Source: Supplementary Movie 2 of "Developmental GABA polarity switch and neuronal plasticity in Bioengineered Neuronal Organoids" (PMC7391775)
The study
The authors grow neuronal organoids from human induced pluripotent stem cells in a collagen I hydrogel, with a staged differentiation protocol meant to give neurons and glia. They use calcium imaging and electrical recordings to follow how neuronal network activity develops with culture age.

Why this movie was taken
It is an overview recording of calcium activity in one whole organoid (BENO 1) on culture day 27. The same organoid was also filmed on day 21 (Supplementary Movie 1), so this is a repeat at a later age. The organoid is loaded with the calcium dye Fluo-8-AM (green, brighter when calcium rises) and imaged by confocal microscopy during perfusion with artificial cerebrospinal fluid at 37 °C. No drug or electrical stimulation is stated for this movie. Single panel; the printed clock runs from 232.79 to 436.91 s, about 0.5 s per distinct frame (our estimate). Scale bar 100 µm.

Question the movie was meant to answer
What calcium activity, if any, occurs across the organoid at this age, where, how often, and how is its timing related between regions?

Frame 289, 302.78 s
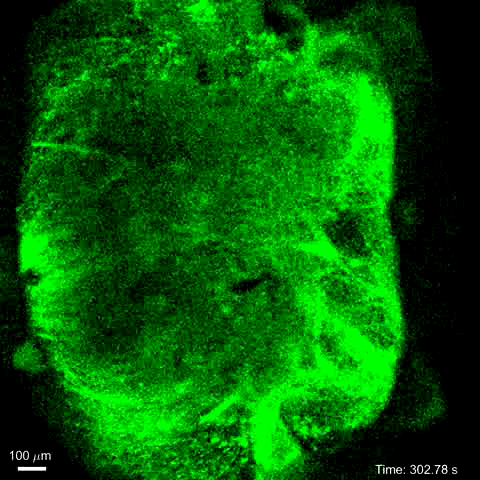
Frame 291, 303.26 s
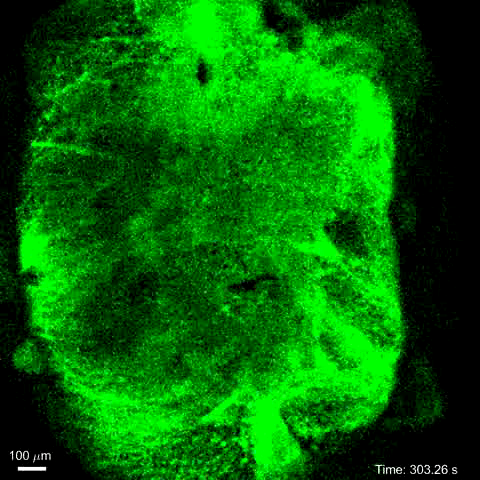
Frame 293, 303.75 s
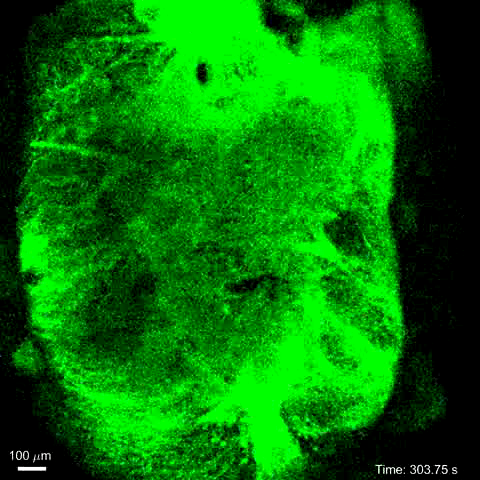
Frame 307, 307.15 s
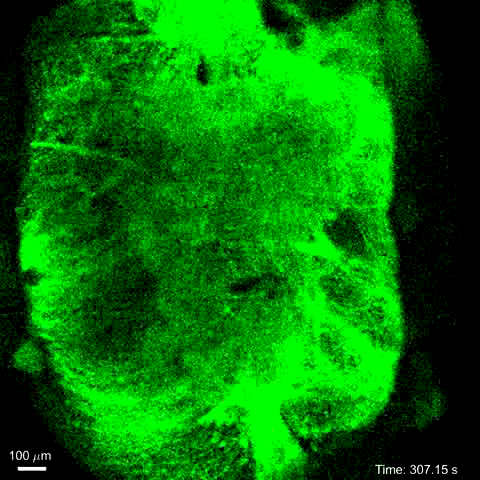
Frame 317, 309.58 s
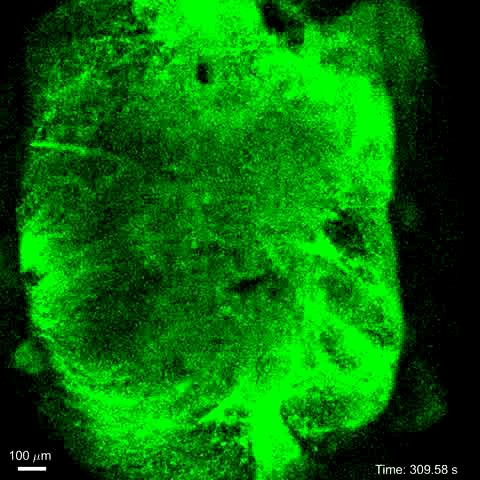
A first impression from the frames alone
Recruitment order within the same rows suggests a focus near the oval gap. At 303.26 s the tissue around and beneath the oval gap is already hazy and bright, while tissue several hundred micrometres toward the margin has barely risen; by 303.75 s that tissue saturates too. Established point: a laser-scanning confocal reads rows at different times, so an apparent lead of the oval-gap end over the strand end could be partly raster phase. The gap and margin share rows, so row timing cannot create most of their lag. Inference: this within-row delay is better evidence for a local ignition site than the end-to-end comparison in the notes. In the first burst the gap tissue also rose before the adjoining margin, though the strand end was equally early.

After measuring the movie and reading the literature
Organoid bursts start unevenly, early around oval gap
In 2 of 2 whole-organoid calcium bursts in this movie, tissue around a small oval gap lit up a fraction of a second before tissue further out on the same image rows; scanning cannot cause that, but where the bursts begin was not tested.

The first reader noticed that, as the second burst begins, tissue around the oval gap is bright while tissue towards the margin on the same rows is not. This is real in 2 of 2 bursts. On pixels that never clip, the gap areas had reached 64-70% of plateau in frame 291, against 12% in the outer top-right lobe and 20% under the right margin. In the first burst the values are 19-34% against about zero. Matched rows show it too, and the tissue did not move. One point is overstated: the margin nearest the gap was already 44% up.

What is untested comes first for the interpretation. No test here can locate an ignition site: there are two bursts, one plane, half-second frames and no recorded scan direction. Against a focus at the gap, a left bundle was at 67% and 75% of plateau, at or above the gap in both bursts.

Movie 3, of another organoid, shows what scanning does. In three of six bursts the first frame is split by a near-straight horizontal edge, at varying rows and bright below, as top-to-bottom reading of a nearly synchronous organoid would give (inference). The control is imperfect: 4 of 25 row bands are uneven there, against 11 of 24 in the main movie. If the main movie was scanned likewise, raster hides a lead of the gap over the lower domain, roughly 0.2-0.35 s and 0.4-0.5 s in the two bursts, and the left bundle may really be later than the gap (inference).

Between the two bursts the gap areas gained while the lower domain lost (-0.15±0.04 and -0.10±0.03). A fixed pattern sampled at another moment would move every area the same way, so relative timing or rise speed changed. The strand's own change is not significant, and this is one pair of bursts. In Movie 1, the same organoid six days earlier, the first-frame maps of two bursts do not correlate, but too few rows could be tested for the lag.

The paper partly covers this. Fig. 4b appears to be this recording, labelled d35; its map separates the gap domain from the under-margin patch and lower domain. Supplementary Fig. 6c shows that the lower end, stimulated at high frequency, can drive the gap end. Neither gives onset order, and Figs 1 and 6 add nothing on it. Alternating burst initiation zones are known from rat cultures, and focal starts from embryonic brainstem. What remains new is a modest measurement: a same-row recruitment lag in one human organoid.

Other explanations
1. Raster phase. One line takes about 1 ms (inference), so it cannot make the same-row lag; it does shape between-row gradients. Sole cause: 2%.
2. Clipping hides a simultaneous rise. Against: the lag stays on pixels never clipped in either burst. For: the bright right rim cannot be timed. 4%.
3. Slower rise, not later start. For: under-margin tissue reaches only 0.74-0.82 in the second frame, so it may apply there. Against: the outer lobe goes from 0.00-0.12 to 0.97-1.00 in one frame. Contributing: 30%.
4. Origin outside the focal plane or field; the gap is only first in view. Nothing excludes it. 35%.
5. More than one or shifting start site. For: between the two bursts the gap areas gained while the lower domain lost (-0.15±0.04, -0.10±0.03); a fixed pattern with fixed kinetics moves all areas the same way whatever the scan direction. In Movie 1 the two first-frame maps do not correlate (r = 0.08). Against: one pair of bursts, the strand change is not significant, and the lower domain rose more slowly in burst 2 (0.76-0.78 against 0.90-1.00 in the second frame), so its kinetics may differ. 45%.
6. Electrical stimulation. Supplementary Fig. 6c shows apparently this organoid stimulated at the lower end every 30 s; the movie's bursts are 47.6 s apart and no stimulus is stated. 5%.

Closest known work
Nearest: PMC6554329 (opened). Rat cortical cultures start bursts from a few alternating initiation zones, each with its own propagation pattern. Same: local, unevenly spread network bursts. Differs: 2D, electrical, many hundreds of bursts. What is left as new here: the same-row recruitment lag in a whole collagen-embedded human organoid, 2 of 2 bursts, one organoid.

PMC5209361 (opened): embryonic mouse brainstem calcium waves, most from one midline initiation zone. Same: focal start in developing tissue. Differs: a real brain region with a known zone.

PMC9338020 (opened): human brain organoid bursts starting within 100 ms, with burst-to-burst variation. No burst-origin map in the passages read.

PMC9474390 (opened): human cerebral organoid slices with network bursts and axonal velocity. No burst-origin map in the passages read.

PMC7835516 (abstract only): rat cortex burst suppression begins at a shifting focus.

PMC7391775 is the source (opened).

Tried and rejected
Automatic onset detection gave four real events in the main movie (two network bursts, two of the lower-right fragment) and two empty ones (file indices 345, 375), which were discarded; that run stopped with an error and was redone with checked onsets. Movie 3 fractions above 1 in a check (bursts 79 and 120) come from a peak window in the decay and were not used. Strand values that included clipped pixels (0.52 to 0.26) shrank to 0.34±0.07 and 0.18±0.07 on unclipped pixels, so the strand is no longer used for the change between bursts. I had treated Movie 3 as synchronous within rows; the same test found 4 of 25 bands uneven, so that was softened.

